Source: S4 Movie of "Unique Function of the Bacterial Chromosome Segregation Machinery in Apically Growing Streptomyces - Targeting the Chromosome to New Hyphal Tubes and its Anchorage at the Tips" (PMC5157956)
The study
The authors label the chromosomal replication origin region (oriC) in the filamentous, tip-growing bacterium Streptomyces coelicolor, whose hyphal cells hold many chromosome copies. They use time-lapse microscopy to ask how chromosomes are distributed during vegetative growth, spore germination and branching, and whether the segregation proteins ParA and ParB play a part.

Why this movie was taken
It is the control ("wild type" FROS strain DJ-NL102, parA and parB intact) for the branching experiments; a parA deletion strain was filmed separately. An array of 120 tetO repeats sits about 29 kb from oriC and is bound by TetR-mCherry, so red foci mark oriC regions. The grey image is probably DIC (transmitted light), showing the hyphae, as in the paper's matching figure. Single panel; the red channel also contains scattered background speckle. Growth was on solid minimal medium with mannitol at 30°C. The methods give one image every 10 min; no clock or scale bar is visible in the frames supplied. 9 frames.

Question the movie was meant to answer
Where are the labelled oriC regions while a hyphal branch forms and grows, and does their position change over time?

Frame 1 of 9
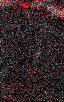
The parent hypha has not yet put out a visible branch: a faint length of it lies along one edge of the field, and the medium beside it, where a branch could grow, holds no recognisable cell outline. Streptomyces hyphae extend only at their tips, where, in other work, the scaffold protein DivIVA directs new wall synthesis. A lateral branch begins when a new DivIVA focus marks a site on the side wall and creates a fresh tip. Because cross-walls are sparse, each compartment shares many chromosome copies, and a new branch begins as an outgrowth that must receive its DNA from the parent.

TetR-mCherry bound to the tetO array reports the oriC region of each chromosome. One strong focus sits in the parent hypha, probably one oriC or several too close to resolve; a weaker, diffuse signal further along may be others out of focus. The scattered speckle in the medium cannot be read as chromosomes.

ParB is known to bind parS sites near oriC, and ParA, which is found at hyphal tips, interacts with it. With both intact here, the movie asks when an oriC enters the branch, and whether it then keeps pace with the advancing tip or stays behind.

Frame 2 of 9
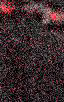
The parent hypha is probably starting a branch: its side wall now bulges toward the open medium, next to a compact TetR-mCherry focus. The bulge stands well above the noise, but it projects less than about one hyphal width and sits where the parent bends, so its shape alone cannot yet separate a new tip from the bend. It would fit local wall synthesis at a newly established tip.

That oriC focus lies within the parent, beside the bulge rather than in it. It was probably part of the diffuse signal seen there earlier, now in better focus or more tightly clustered, so it need not mean new replication. If the bulge is a branch, it is beginning without a visible oriC of its own.

The other strong focus now lies further along the parent, away from this site. Drift of the whole hypha accounts for only about a third of that displacement, leaving more than one hyphal width of real change if it is the same focus. It could equally be a different oriC coming into focus, so nothing here ties it to active segregation by ParA and ParB.

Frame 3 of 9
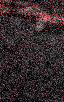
The bulge on the parent's side wall now looks like a true young branch: it has persisted and reaches further into the medium as a short, rounded outgrowth. This supports the earlier suspicion of a new tip, where wall synthesis is probably focused by DivIVA, although DivIVA is not labelled here.

The brightest TetR-mCherry signal still lies in the parent beside the branch's base, while the outgrowth itself shows no clear focus. The tip is therefore extending ahead of any resolvable oriC, and the gap between them has grown by about half a hyphal width. The signal is also dimmer, broader and patchier along the parent, which could mean several origins near the junction, or a focus blurred by motion or defocus; it does not show replication.

Once the drift of the hypha is allowed for, this oriC signal has hardly moved, by no more than about a third of a hyphal width, so there is no sign yet that an origin is being drawn toward the neck. The other strong focus has faded, probably from defocus or because it has left the field.

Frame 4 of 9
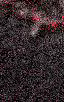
The young branch keeps elongating by tip growth, and an oriC cluster in the parent now lies across from its neck. The branch is a longer, slanted outgrowth with a narrower form, as expected if new wall is added mainly at its apex. The clearest oriC regions are still in the parent, and a trace of signal inside the branch is no stronger than the surrounding speckle.

The broad signal at the junction now resolves into two clusters, one at the neck and one further along the parent. With the shared drift of parent and branch removed, the one at the neck is nearly a hyphal width closer to the branch than the earlier peak was, and its distance to the apex has hardly changed although the tip has grown. These could be origins already present in the earlier patchy signal, now better separated or in focus; duplication cannot be inferred.

This is the first sign of an origin approaching the branch. It might be an early step in delivery, perhaps by ParA acting on ParB-bound origins, but chromosome diffusion, cytoplasmic movement or a change of focus could also place it there. The branch is probably being filled by cytoplasm first, though unlabelled parts of a chromosome could already be inside.

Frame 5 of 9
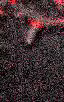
The branch keeps extending from its tip, and an oriC signal has now gathered at its mouth. The outgrowth is longer and straighter, having gained about twice as much length as in the previous interval, while a broad, strong TetR-mCherry cluster fills the junction and reaches the neck. The rest of the branch toward the apex still has no distinct focus, and the distance from cluster to tip has grown, so the tip remains ahead of the origins and has sped up without one inside.

The separate cluster further along the parent is no longer distinct; only patchy signal remains on that side. Its origins may have moved toward the junction and joined those there, or it may have gone out of focus while the junction came into focus. The brighter signal therefore cannot be read as replication.

Origins waiting at the neck are well placed to enter, which continues the approach begun in the last interval. ParA-ParB transport, chromosome diffusion and cytoplasmic flow into the branch all remain possible, and entry itself is not yet shown.

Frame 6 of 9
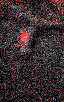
An oriC region has now entered the branch, the first clear entry in this movie. The strong TetR-mCherry cluster that filled the junction is gone from there, and a compact, bright focus with nearly the same total signal lies beyond the neck, inside the outgrowth. The simplest reading is that origins waiting at the mouth moved in together, probably as one chromosome or several too close to resolve, rather than a copy being made and left behind.

The branch has also lengthened and shifted slightly, but that cannot explain the move: the focus has closed on the apex, to about two hyphal widths behind it, reversing the earlier widening of the gap. Weaker signal reaches further toward the tip, though the apex itself still shows no distinct focus.

Entry within one interval, after the cluster had lain beside the neck, fits capture of ParB-bound origins by ParA associated with the tip, and strengthens the delivery idea. In other work, ParA is recruited to hyphal tips by the polarity protein Scy (PMC3718342). Cytoplasmic flow into the growing branch could still contribute; this strain alone cannot separate them.

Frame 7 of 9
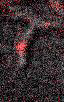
The oriC cluster that entered the branch is now moving outward with the growing tip, though a little more slowly. The branch has lengthened markedly, and the TetR-mCherry focus has advanced by roughly two-thirds to three-quarters as much, so it trails the apex by a slightly wider gap of about two and a half hyphal widths. Behind it, the stretch back to the neck holds no distinct focus.

A hypha adds wall at its apex and leaves the older side wall in place, so an origin tied to that wall would have fallen behind by the full growth of the tip. This one has moved away from the neck, which fits an elastic link to the tip complex through ParB and ParA rather than a rigid one. Bulk cytoplasm advancing with the tip could also carry it.

The focus has a dimmer peak and looser form, with signal trailing toward the apex. Its total signal is nearly unchanged, so bleaching is unlikely; defocus or slight separation of several origins could explain the spread. A weak spot in the parent, nearly two hyphal widths from the neck, may be another oriC that stayed behind, but it is too faint to be sure.

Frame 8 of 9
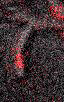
The branch tip and its oriC cluster advance together for a second interval, so their coupling now looks sustained. The branch has lengthened again while its junction has barely moved. The TetR-mCherry cluster has travelled at least as far as the apex, keeping the gap to the tip similar or slightly smaller, and the stretch back to the neck is longer and still lacks a clear focus. Origins left to diffuse would be expected to lag or spread back, so this fits ParB-bound origins held near the tip by ParA, though cytoplasm moving with the tip remains possible.

The cluster is now drawn out along the branch, with two unevenly bright parts. This could be two origins beginning to separate, perhaps after replication, but noise or motion could also produce it.

The weak spot in the parent near the neck has become diffuse, so it remains doubtful as an origin left behind. Strong signal further away, near the parent, cannot be securely assigned to this hypha.

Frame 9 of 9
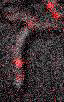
The oriC signal in the branch has separated into two foci, and the leading one has closed on the growing tip while the other lags. The branch has lengthened again, and the drawn-out TetR-mCherry cluster is now two foci with a gap of nearly two hyphal widths. The weaker one, with roughly a quarter of the pair's signal, lies just over one hyphal width behind the apex, about half the distance the undivided cluster kept after the first interval following its entry. The brighter one lies about three hyphal widths behind the apex, roughly where the leading part of the cluster was before.

If the two parts of the earlier cluster kept their order, both have moved outward, the leading one at least as fast as the tip and the other at about half that speed. Alternatively most of the cluster stayed in place and a smaller part moved ahead. Either way, a leading oriC drawn close to the tip while its partner lags fits capture through ParB and ParA; cytoplasm carrying everything forward equally would not easily explain the split. The leading focus is well above the background but is seen apart only in this frame.

The pair may be sister origins after replication in the branch, or chromosomes that entered together; the unequal brightness could mean that the trailing focus holds several origins or is simply in better focus. A replisome marker would be needed to tell.

A modest focus has reappeared at the branch's junction with the parent, possibly another oriC available to follow or one newly in focus. The strong signal further away is now two distinct foci, still not assignable to this hypha.

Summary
A Streptomyces hypha branches by making a new growing tip on its side wall, and this branch must receive chromosomes from the parent compartment. Assuming consecutive frames at 10 min intervals, a bulge clearly above the noise appeared at 10 min (frame 2) and was a convincing young branch by 20 min. Until 40 min the tip extended without any resolvable TetR-mCherry focus inside it. An oriC cluster lay across from the neck by 30 min and filled the junction at 40 min. By 50 min (frame 6) a strong cluster with nearly the same total signal had entered. From 50 to 70 min it moved outward behind the tip, lagging slightly in the first interval and catching up in the second, about two to two and a half hyphal widths behind the apex. By 80 min it appeared as two foci: a fainter leading one just over one hyphal width from the apex and a brighter one about three widths back. Both lie further from the neck than the cluster did at 60 min. Tip capture through ParA and ParB fits, but is not shown.

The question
For this one branch, the movie answers the question clearly about position, but only partly about how origins are tied to the tip. The oriC regions stayed in the parent during emergence (frames 2–3), approached the neck (frame 4), gathered at it (frame 5), entered by frame 6, then moved away from the neck behind the advancing apex (frames 7–8). In frame 9 two foci lie in the outer part of the branch, and another weak one lies at the junction. Position therefore does change over time. The whole hypha drifts by up to about 6 pixels (most of a hyphal width) per frame early on, so positions must be read relative to the branch; noise and defocus limit distances, especially in frames 1–4. Whether ParA and ParB drive the movement cannot be judged from this strain alone. In the companion movie of the strain without parA, one branch also emerged and grew to about 70 min without a clear oriC focus inside it, then hardly lengthened to 90 min while foci stayed in the parent. That single contrast points to ParA helping origins enter. A later paper summarises earlier work as showing the apical chromosome anchored to the tip through ParB and ParA (PMC13121528).

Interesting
1. Branch extension speeds up, but the rise begins before oriC entry. Growth per interval was about 0.5 hyphal widths early, 0.9 from frame 4 to 5 with the origins still at the neck, then 1.2 to 1.6 after entry, without further steady acceleration. A maturing tip could explain this; a local chromosome might help sustain it. Confidence is moderate for the rates and low for causation. Timing entry against tip speed in many branches, with and without parA, would test this.

2. Most of the branch behind the cluster has no clear oriC focus in frames 7–9. Chromosomes could be strung out with their origins leading, or this stretch could hold little DNA. Confidence in the gap is moderate. A nucleoid marker and a label near the chromosome ends would distinguish these.

3. One cluster becomes two unequal foci inside the branch. They could be newly replicated sisters or chromosomes that entered together. Confidence is moderate that there are two foci, but low on their cause. A DnaN replisome reporter, with faster imaging in several focal planes, would test this.

